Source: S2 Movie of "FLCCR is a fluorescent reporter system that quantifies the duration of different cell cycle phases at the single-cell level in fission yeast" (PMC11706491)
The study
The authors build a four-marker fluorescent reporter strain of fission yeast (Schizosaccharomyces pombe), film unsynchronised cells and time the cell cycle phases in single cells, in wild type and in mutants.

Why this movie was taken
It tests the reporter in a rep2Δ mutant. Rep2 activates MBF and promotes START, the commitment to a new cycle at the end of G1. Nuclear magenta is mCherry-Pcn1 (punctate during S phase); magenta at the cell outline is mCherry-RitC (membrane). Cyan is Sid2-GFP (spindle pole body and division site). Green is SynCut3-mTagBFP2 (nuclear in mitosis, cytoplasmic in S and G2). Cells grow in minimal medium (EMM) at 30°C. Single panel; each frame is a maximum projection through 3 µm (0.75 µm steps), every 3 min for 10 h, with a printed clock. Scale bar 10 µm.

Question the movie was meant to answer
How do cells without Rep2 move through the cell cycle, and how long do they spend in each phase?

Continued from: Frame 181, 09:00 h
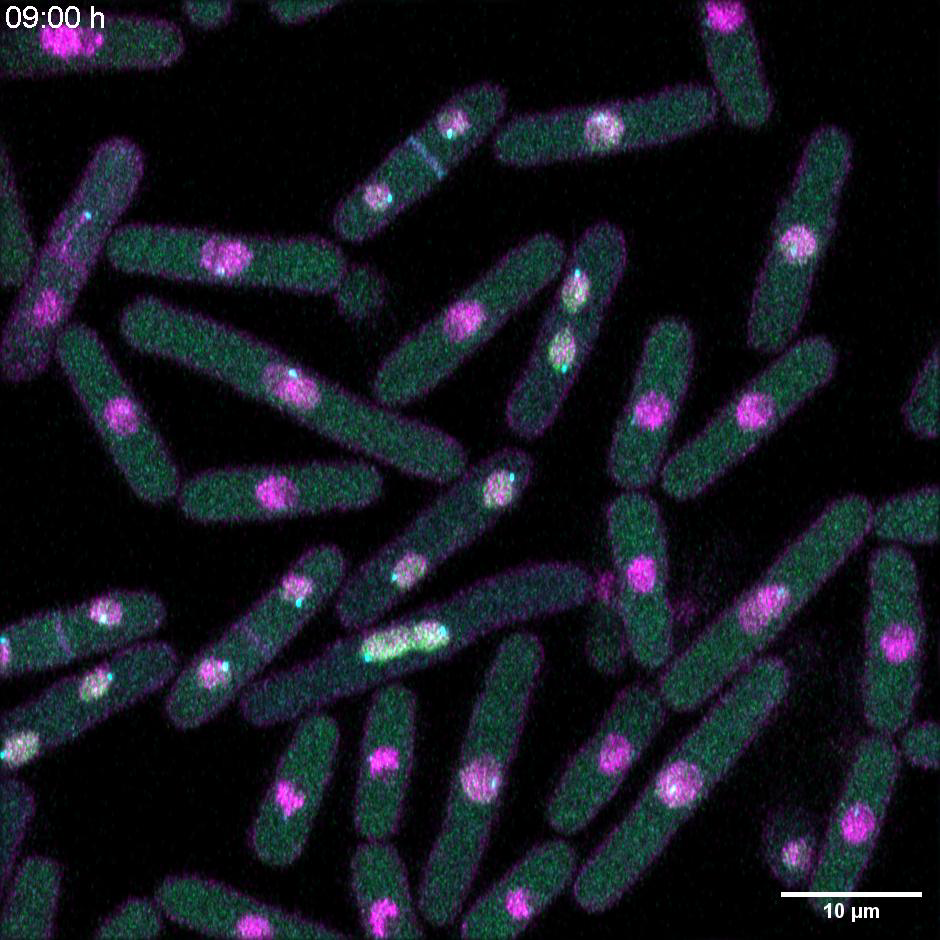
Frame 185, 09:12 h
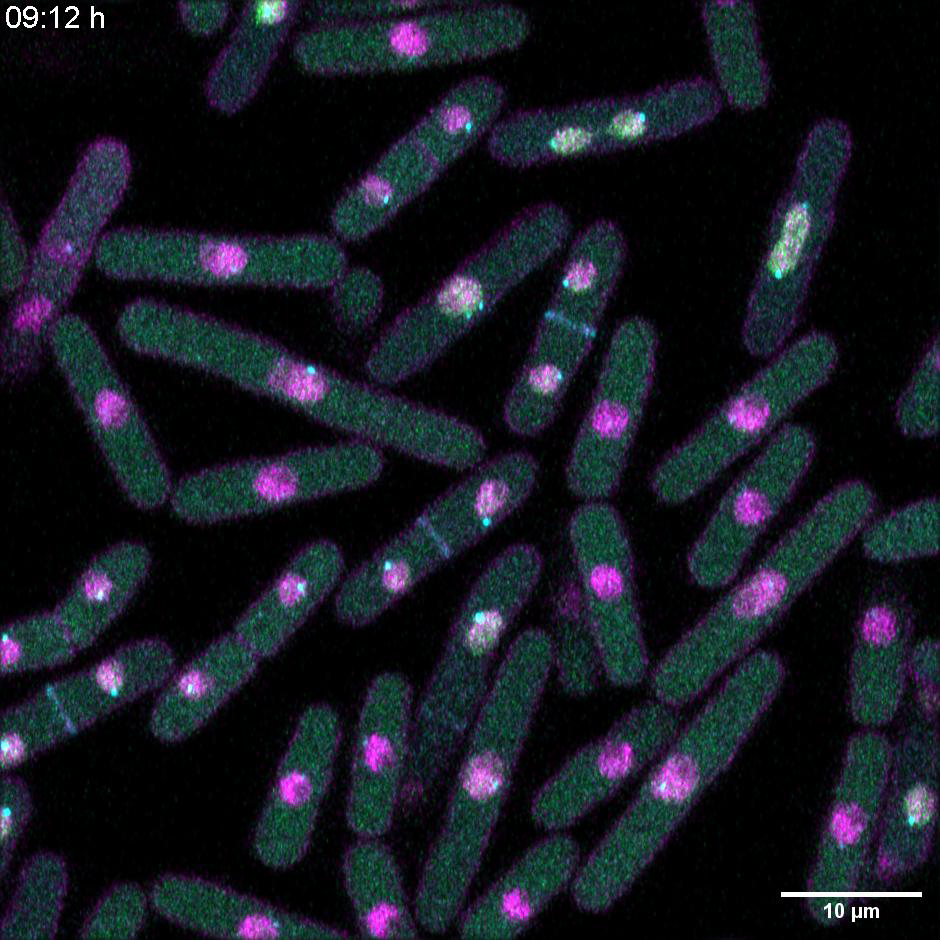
Mitosis is again fast in cells without Rep2, whatever their length at entry. The long lower cell has two nuclei by 09:03 and they move apart by 09:06. It then tilts, leaving one SynCut3-rich nucleus in view with a faint Sid2 line forming at mid-cell by 09:12. The two shorter importers fill their nuclei with SynCut3 by 09:03–09:06; the top one divides its nucleus by 09:12, while the upper-right one is stretching. A central cell of about 17 µm now starts import with two Sid2 spots, yet the 27 µm cell beside it still has not, so its G2/M delay continues.

Cytokinesis follows on time: Sid2 spans the middle of the three cells that divided their nuclei by 09:00, and the lower-centre and left septated pairs now bend apart. Their Pcn1 remains unclustered, consistent with G1.

The abnormal cell's upper daughter keeps only a weak Pcn1 patch beside a Sid2 spot, and its cytoplasm holds nearly twice its neighbours' mCherry. Pcn1 therefore probably lacks a normal nucleus to enter; tilt alone would not brighten the cytoplasm.

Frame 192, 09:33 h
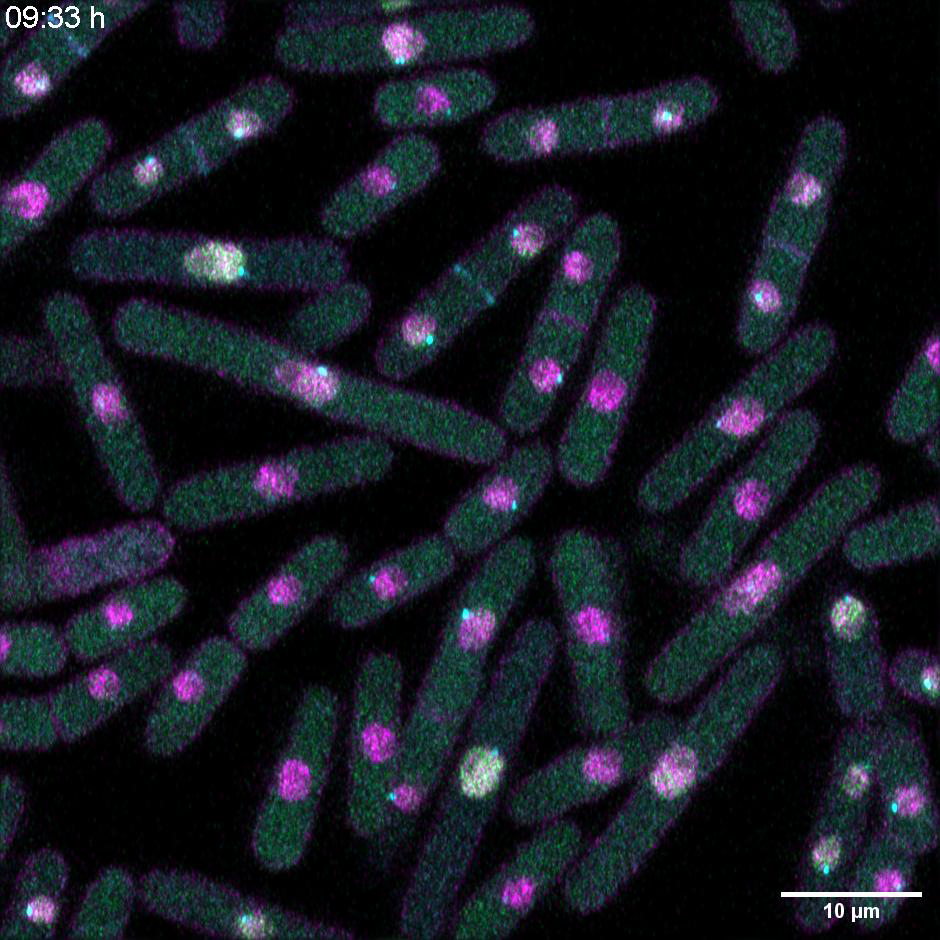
Once Rep2-deficient cells commit to mitosis, they again finish it quickly, whatever their length. The central 17 µm cell fills its nucleus with SynCut3 by 09:15, stretches it at 09:18 and has two nuclei by 09:24, with Sid2 at mid-cell from about 09:27. The lower-right cell reaches two nuclei by 09:33. A left-hand cell of about 19 µm and a lower-central one of about 23 µm complete import by 09:33, yet the longest cell, now about 29 µm, still keeps SynCut3 mainly cytoplasmic.

Cytokinesis also proceeds: in the two upper-right cells, Sid2 spans the middle by 09:24 and RitC marks the septum by 09:33. The long lower cell, flatter again, shows two nuclei and a faint septum. The central pair has parted with Pcn1 still fairly even, consistent with G1, while small lower-left daughters hold more compact Pcn1, probably entering S after separation.

A cell rich in cytoplasmic mCherry, probably the abnormal daughter after drifting, shows no distinct nucleus, which strengthens the case for faulty nuclear inheritance, though tilt could hide one.

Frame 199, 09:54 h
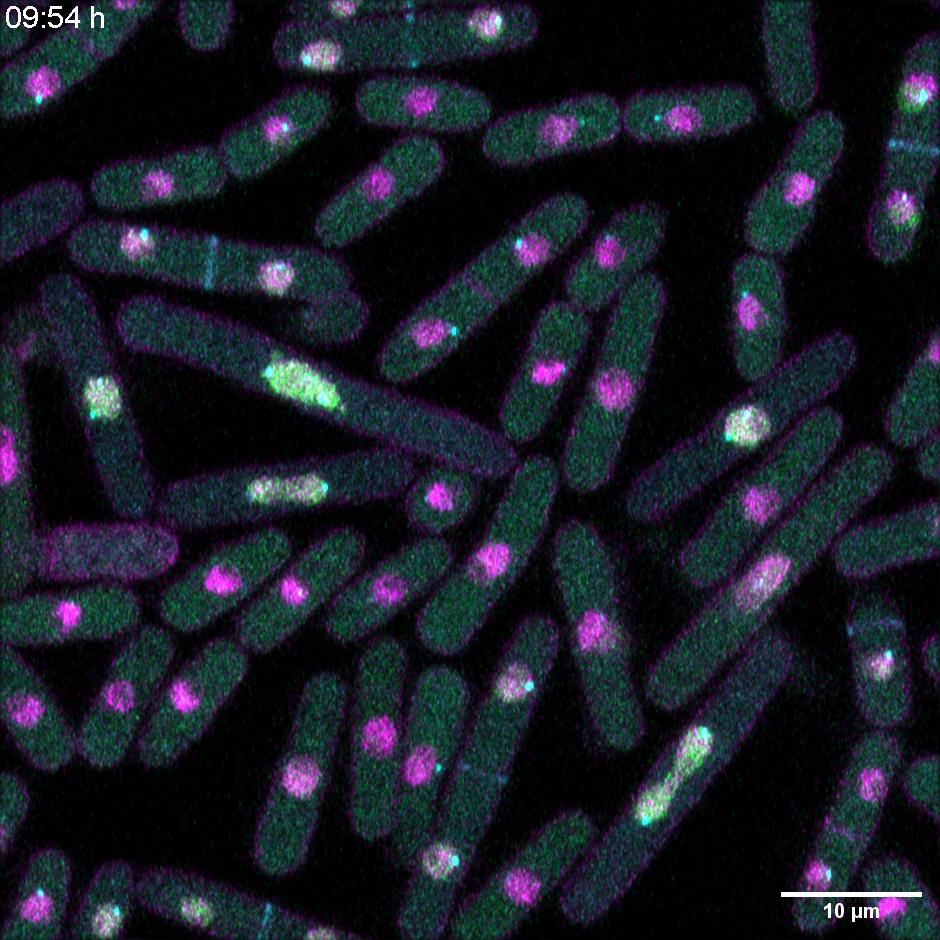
The longest cell, near 29 µm, finally commits to mitosis, so its long G2/M delay was again a slow switch, not a permanent block. Sid2 brightens beside its nucleus as SynCut3 import strengthens from 09:39–09:42; SynCut3 fills the nucleus by 09:48. At 09:54 that nucleus is irregular and elongated but undivided, perhaps deformed by an early spindle. A cell of only about 17 µm, just below it, imports SynCut3 by 09:48 and is already in anaphase, as is a 24 µm cell at lower right. Another cell of about 24 µm still waits, so length remains a poor predictor of entry.

The earlier importers divide their nuclei by 09:42 and carry Sid2 across the middle by 09:48–09:54.

Late START recurs in the small central sisters: they part by about 09:39, and one holds compact, bright Pcn1 at 09:54. Newly parted upper pairs keep mostly even Pcn1, consistent with G1. The mCherry-rich cell still shows no nucleus.

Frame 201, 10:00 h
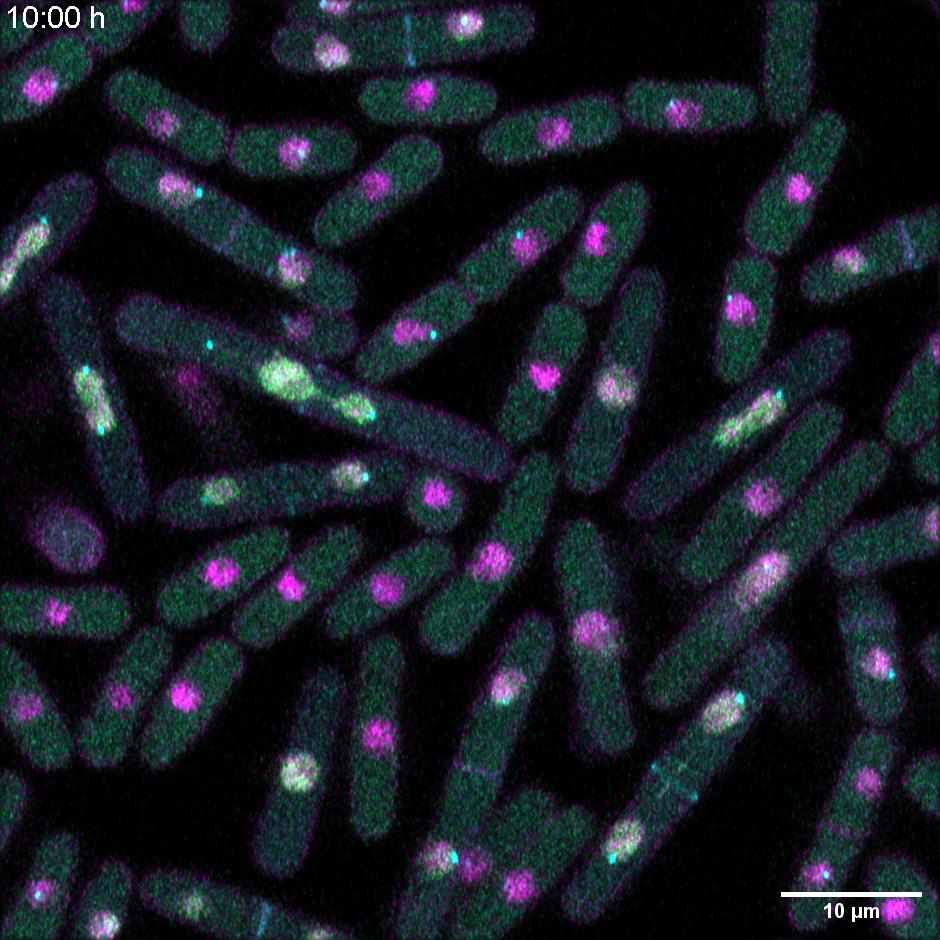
The longest cell's late mitosis now goes wrong, so mitosis is quick but not always accurate after a long delay. One Sid2-marked pole pulls out a tapered nuclear extension at 09:57; at 10:00 it sits alone, about 4 µm beyond the edge of the nearest nuclear mass. SynCut3 fills two clearly unequal masses, still thinly joined, with the other pole on the smaller one. The spindle has probably lengthened without carrying the chromosomes evenly, perhaps after faulty attachment or damaged, incompletely replicated DNA. This cell is the sister of the one that carried two Pcn1 bodies, so both failures may trace back to their parent's hurried mitosis.

Other cells stay brisk: the 24 µm lower-right cell has two nuclei by 09:57 and Sid2 at its middle by 10:00, while the left-hand and right-centre importers stretch their nuclei. A cell of about 15 µm completes import, yet the other 24 µm cell still waits.

Late START recurs: the second small central sister now compacts Pcn1, after separation and after its partner. Without Rep2, then, the recurring change is delayed replication in small daughters, followed by a variable G2.

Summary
Fission yeast elongate in G2, enter mitosis when CDK activity rises (reported by SynCut3 import), divide the nucleus, septate under Sid2 signalling, then pass START and replicate (Pcn1 clustering). In these rep2Δ cells, the steps from mitosis to septation usually ran briskly. After SynCut3 filled the nucleus, two nuclei appeared within about 10–15 minutes, Sid2 crossed the middle some 5–10 minutes later, and daughters parted roughly 25–40 minutes after nuclear division.

Replication came late. The first septating cell's daughters separated by 00:24 but clustered Pcn1 only around 00:51–01:03, and most small sister pairs through 10:00 repeated that order. Larger daughters replicated earlier, before or as they parted (04:21–04:24, 05:57, 07:48–07:51), though still later than wild type. G2 varied most: many cells entered mitosis 65–95 minutes after Pcn1 clustering, while others grew to 23–30 µm first. Most oversized cells eventually divided, but two sisters from one oversized lineage showed abnormal nuclei (one from 06:03, losing a daughter nucleus at 08:33–08:39; the other at 09:57–10:00).

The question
The movie answers the question well when set beside the study's wild-type movie. In trackable rep2Δ daughters, Pcn1 concentrated a median 48 minutes after nuclear division (middle 80%: 28–65; 33 daughters), against 9 minutes in wild type (6–14; 44 daughters), where replication begins before the septum splits. Pcn1 stayed concentrated for about 21 minutes in both. From the end of clustering to the next SynCut3 import took about 61 minutes without Rep2 (45–108; 22 cells) and 111 in wild type (96–140; 24 cells), so nuclear division to the next import was nearly equal, 138 and 142 minutes. Losing Rep2 thus lengthens G1 and pushes S past separation, and a shorter G2 largely compensates. This agrees with lower expression of the MBF genes cdc18 and cdc22 in rep2Δ cells [PMC12550009]. One brightness threshold defined Pcn1 clustering; tilted or dim cells (14 of 47 rep2Δ daughters) could not be scored, and cells still in G2 at 10:00 are missing, so long G2 phases are undercounted.

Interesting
1. START seems size-dependent: nuclei that divided together by 03:57 began S about 12–27 minutes earlier in 16 µm daughters than in those under 10 µm. Large cells may carry enough activator to offset weak MBF in part. Moderately sure, from few cells. Test by tracking birth size and G1 in rep2Δ and wild type, with wee1 or cdc25 alleles shifting size.

2. Mitotic entry varies from about 15 to 29 µm, and a left-hand cell entered over two and a half hours after its similarly long neighbour. In two delayed cells SynCut3 crept into the nucleus over one to three hours, to three or four times the cytoplasmic level, before full import. This suggests CDK activity held below threshold, perhaps by a replication or damage checkpoint. Sure of the spread, unsure of the cause. Test with Rad52 foci and chk1Δ or cds1Δ.

3. Faulty segregation runs in one family: the cell with two Pcn1 bodies and the longest cell, with unequal masses and a detached pole, are sisters. Their parent entered mitosis only about 40 minutes after its Pcn1 clustered, so incomplete replication may have damaged both; spindle faults or imaging stress could also explain it. Fairly sure of the lineage, despite a brief tilt, and unsure of the cause. Test with histone, tubulin and kinetochore markers, and gentler imaging.

